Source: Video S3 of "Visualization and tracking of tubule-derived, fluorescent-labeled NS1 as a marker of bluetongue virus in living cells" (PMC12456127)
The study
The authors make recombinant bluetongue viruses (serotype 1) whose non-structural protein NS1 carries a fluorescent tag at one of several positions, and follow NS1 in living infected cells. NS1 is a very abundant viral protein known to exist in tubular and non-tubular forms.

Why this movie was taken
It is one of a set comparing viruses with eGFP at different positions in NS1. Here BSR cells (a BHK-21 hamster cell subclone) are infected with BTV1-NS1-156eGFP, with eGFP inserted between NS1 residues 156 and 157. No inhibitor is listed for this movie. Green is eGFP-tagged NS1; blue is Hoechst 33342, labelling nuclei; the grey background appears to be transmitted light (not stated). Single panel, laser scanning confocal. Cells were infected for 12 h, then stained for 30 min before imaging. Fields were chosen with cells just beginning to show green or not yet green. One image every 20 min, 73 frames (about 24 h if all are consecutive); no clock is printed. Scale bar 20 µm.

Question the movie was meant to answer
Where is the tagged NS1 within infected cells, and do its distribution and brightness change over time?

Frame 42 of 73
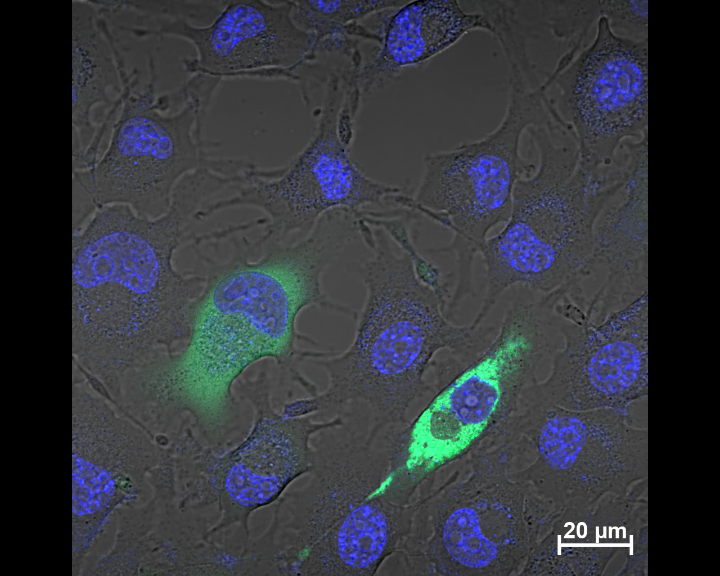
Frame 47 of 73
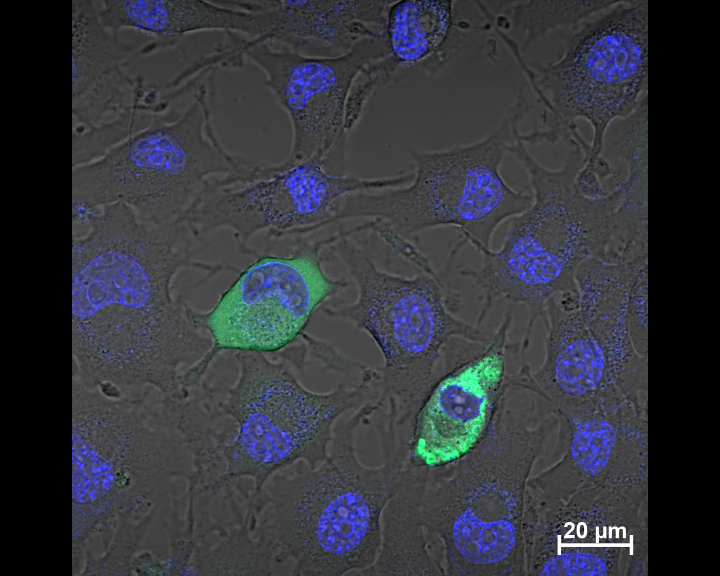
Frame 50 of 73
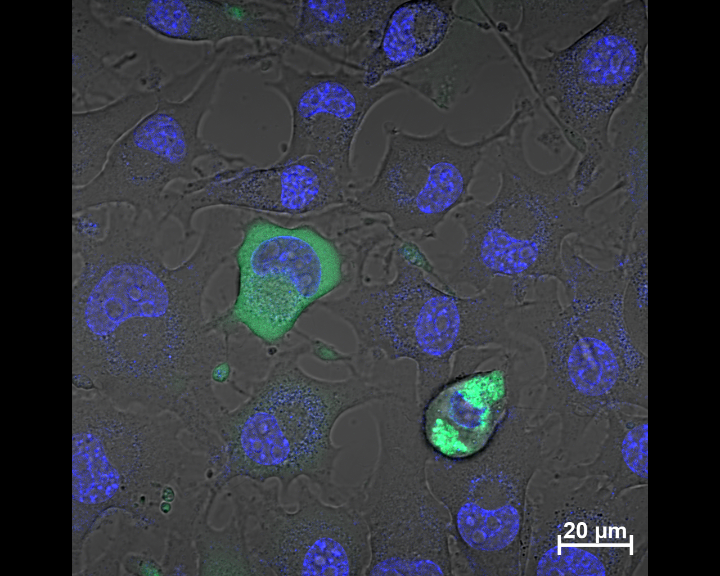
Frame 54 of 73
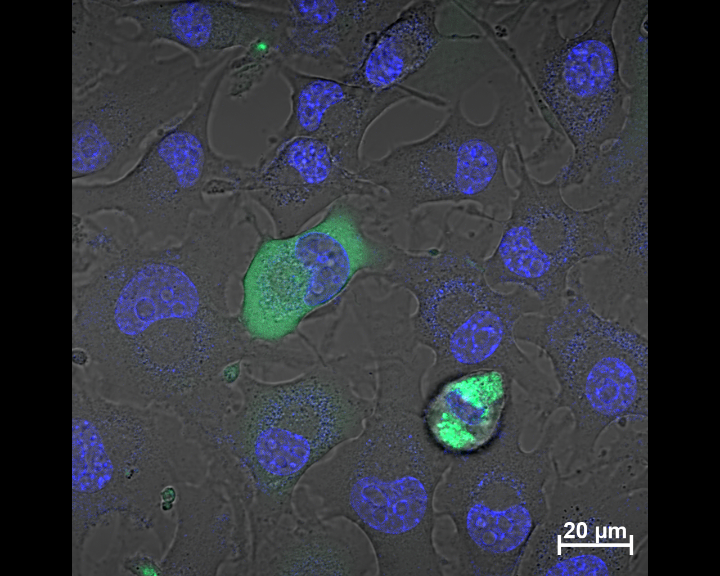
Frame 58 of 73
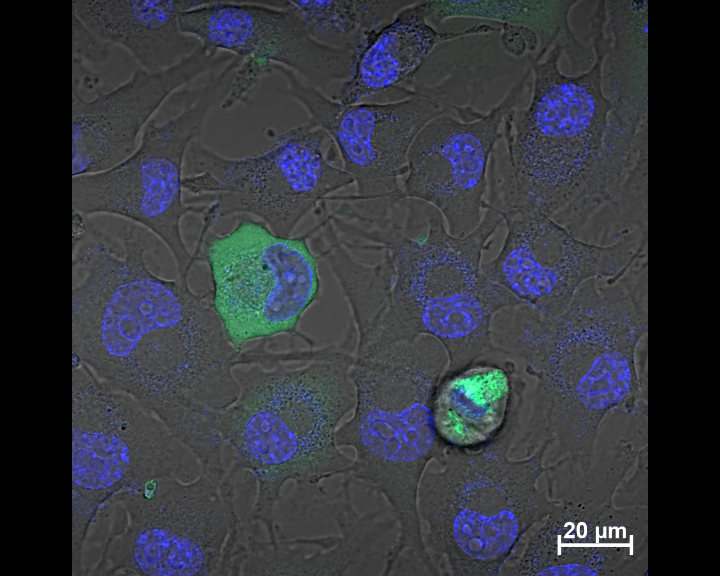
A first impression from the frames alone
A rounded zone ringed by Hoechst-positive puncta and cupped by a kidney-shaped nucleus becomes common across the field. Seen: early in the movie most neighbours have oval nuclei and scattered cytoplasmic Hoechst puncta. From about frame 38, and clearly by frames 54-73, several unrelated cells hold a smooth, rounded area free of puncta, surrounded by a ring of puncta and set into a nuclear indentation. A few large cells already have notched nuclei early. Established: the centrosome-Golgi region can sit in a nuclear notch, and Hoechst can collect in acidic organelles or label mitochondrial DNA. Inference: the apparent spread of this shape through the population is not explained by NS1 level. It could be early infection enlarging a juxtanuclear compartment, a viral inclusion, an aggresome, or a slow response to Hoechst and light. The earlier notes treated the zone mainly as a feature of single cells; the change over time across the population is the unexplained part.

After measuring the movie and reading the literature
Cells slowly grow round patch beside nucleus
During about a day of filming one field of virus-treated cells, a round clear patch pressed against a flattened or dented nucleus was scored in 1 of 31 low-green nuclei early and 27 of 40 late; whether the virus, the dye and light, or the culture caused it was not testable.

The decisive tests, uninfected cells filmed identically, cells without dye or light, and markers for the zone, do not exist in these files. What follows is therefore a change that is seen, with a cause that is untested.

In one field, early nuclei with little green are mostly oval, with scattered Hoechst-positive dots. Later, many have a round clear area about 8-10 um wide beside a flattened or concave nuclear face. In scrambled, green-free, normalised crops I scored it in 1/31 early, 9/35 middle and 27/40 late (10/31, 15/35, 31/40 with ambiguous crops). I was the only scorer, had seen some frames, and cells recur. The last sampled frame fell to 6/14. Contours agree at population level: 7-9% deeply concave in frames 10-36, about 42% after frame 55.

Six of six resident tracks chosen for length seem to convert by eye, but measured depth rises only modestly in five, not in track 7. Track 26 stays oval, and others enter already notched or lose concavity. Within-cell change is thus likely, and turnover adds to it. Nuclei are sharper later, so focus or flattening contributes, yet the rise remains among the sharper half (1/8, 6/16, 22/30).

Neither favoured cause is clean. For infection: NS1 wraps such a zone in a bright cell, one S1 cell looks similar, and the paper shows NS1 at the microtubule organising centre within vimentin. Four of six converters show the zone before green rises. Against: two of six show no clear rise, late nuclei with zones are no greener than those without (1.0 vs 2.0), and the whole field greens late. For imaging stress: 0.5 ug/mL Hoechst and up to a day of imaging, while lower doses slowed growth in another cell type. Against: no paper read links dye to this shape, zone-bearing nuclei are not larger (2210 vs 2461 px), two converters shrink, and division was not counted. I put imaging stress at about 40%, infection 30%, culture ageing 15%.

Fig 5c prints these nuclei, but the text passages read do not mention them. Figs 2, 5, 6 and the legends file were opened; Figs 1, 3, 4 were not. The nearest opened paper is on cytomegalovirus, where a kidney nucleus around a juxtanuclear compartment is established. What remains new is a counted rise in one bluetongue culture, without a control.

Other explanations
1. Infection-linked compartment (early aggresome, MTOC reorganisation, NS2 inclusion), about 30%. For: NS1 wraps a round zone in the lower bright cell; one S1 cell is similar; paper puts NS1 at the MTOC in a vimentin cage; of 6 resident converters, 4 (tracks 2, 10, 11, 14) show the zone before green rises, and track 26, without a zone, stays dark. Against: 2 of 6 (tracks 4, 7) show no clear rise; track 24 is already hazy when its zone is first followed; late zone nuclei are not greener (1.0 vs 2.0); the whole field rises late (median 0.49 to 1.57), so order is expected by default.
2. Culture ageing, spreading or crowding unrelated to virus or dye, about 15%. Untested; no control.
3. Focal drift or flattening revealing an existing cell centre, about 10% as sole cause. For: sharper edges late and in zone crops. Against: rise remains in the sharper half, and tracks 10 and 11 show crisp nucleoli before any zone.
4. Turnover of cells, about 5% as sole cause. For: notched and large nuclei enter (track 28). Against: residents convert by eye.
5. Segmentation, bleaching or scaling: first contours were corrupted; corrected contours and normalised crops keep the population rise.

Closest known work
Nearest opened: PMC3447744 (passages), cytomegalovirus assembly compartment on the MTOC with an enlarged kidney-shaped nucleus, dynein-dependent. Same: shape and position. Differs: unrelated DNA virus, marker-identified compartment. 
PMC12456127 (source, opened): NS1 aggresome at the MTOC with vimentin. Differs: fixed, high-NS1 cells, no time course of a zone in low-green cells. 
PMC11468280 (passages): Hoechst slows proliferation; zone not addressed in passages read. 
Abstracts only: PMC5962532 (SiR-Hoechst, a different dye, G2 arrest); PMC7290758 (Golgi compact in G1, surrounding the nucleus in G2, which fits poorly with simple G2 arrest); PMC1783847 (BTV VP2-vimentin). 
Left as new: only the rise from 1/31 to 27/40 in one filmed field of this culture, cause unknown.

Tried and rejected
Global-threshold segmentation broke at holes and green cells; replaced. Track-wise concavity gave only small rises in 5 of 6 converters and none in the sixth: weak support for within-cell change, which rests mainly on unblinded viewing. Automated ring score too noisy for onset (AUC 0.72). Green before/after order cannot separate causes because the field rises late. Nuclear enlargement as driver is not supported: zone nuclei are not larger. S1 (8 frames) and S2 (18) are dominated by dying or strongly positive cells; S4 cells shrink early, so it does not test microtubule dependence. Mitoses were not counted.

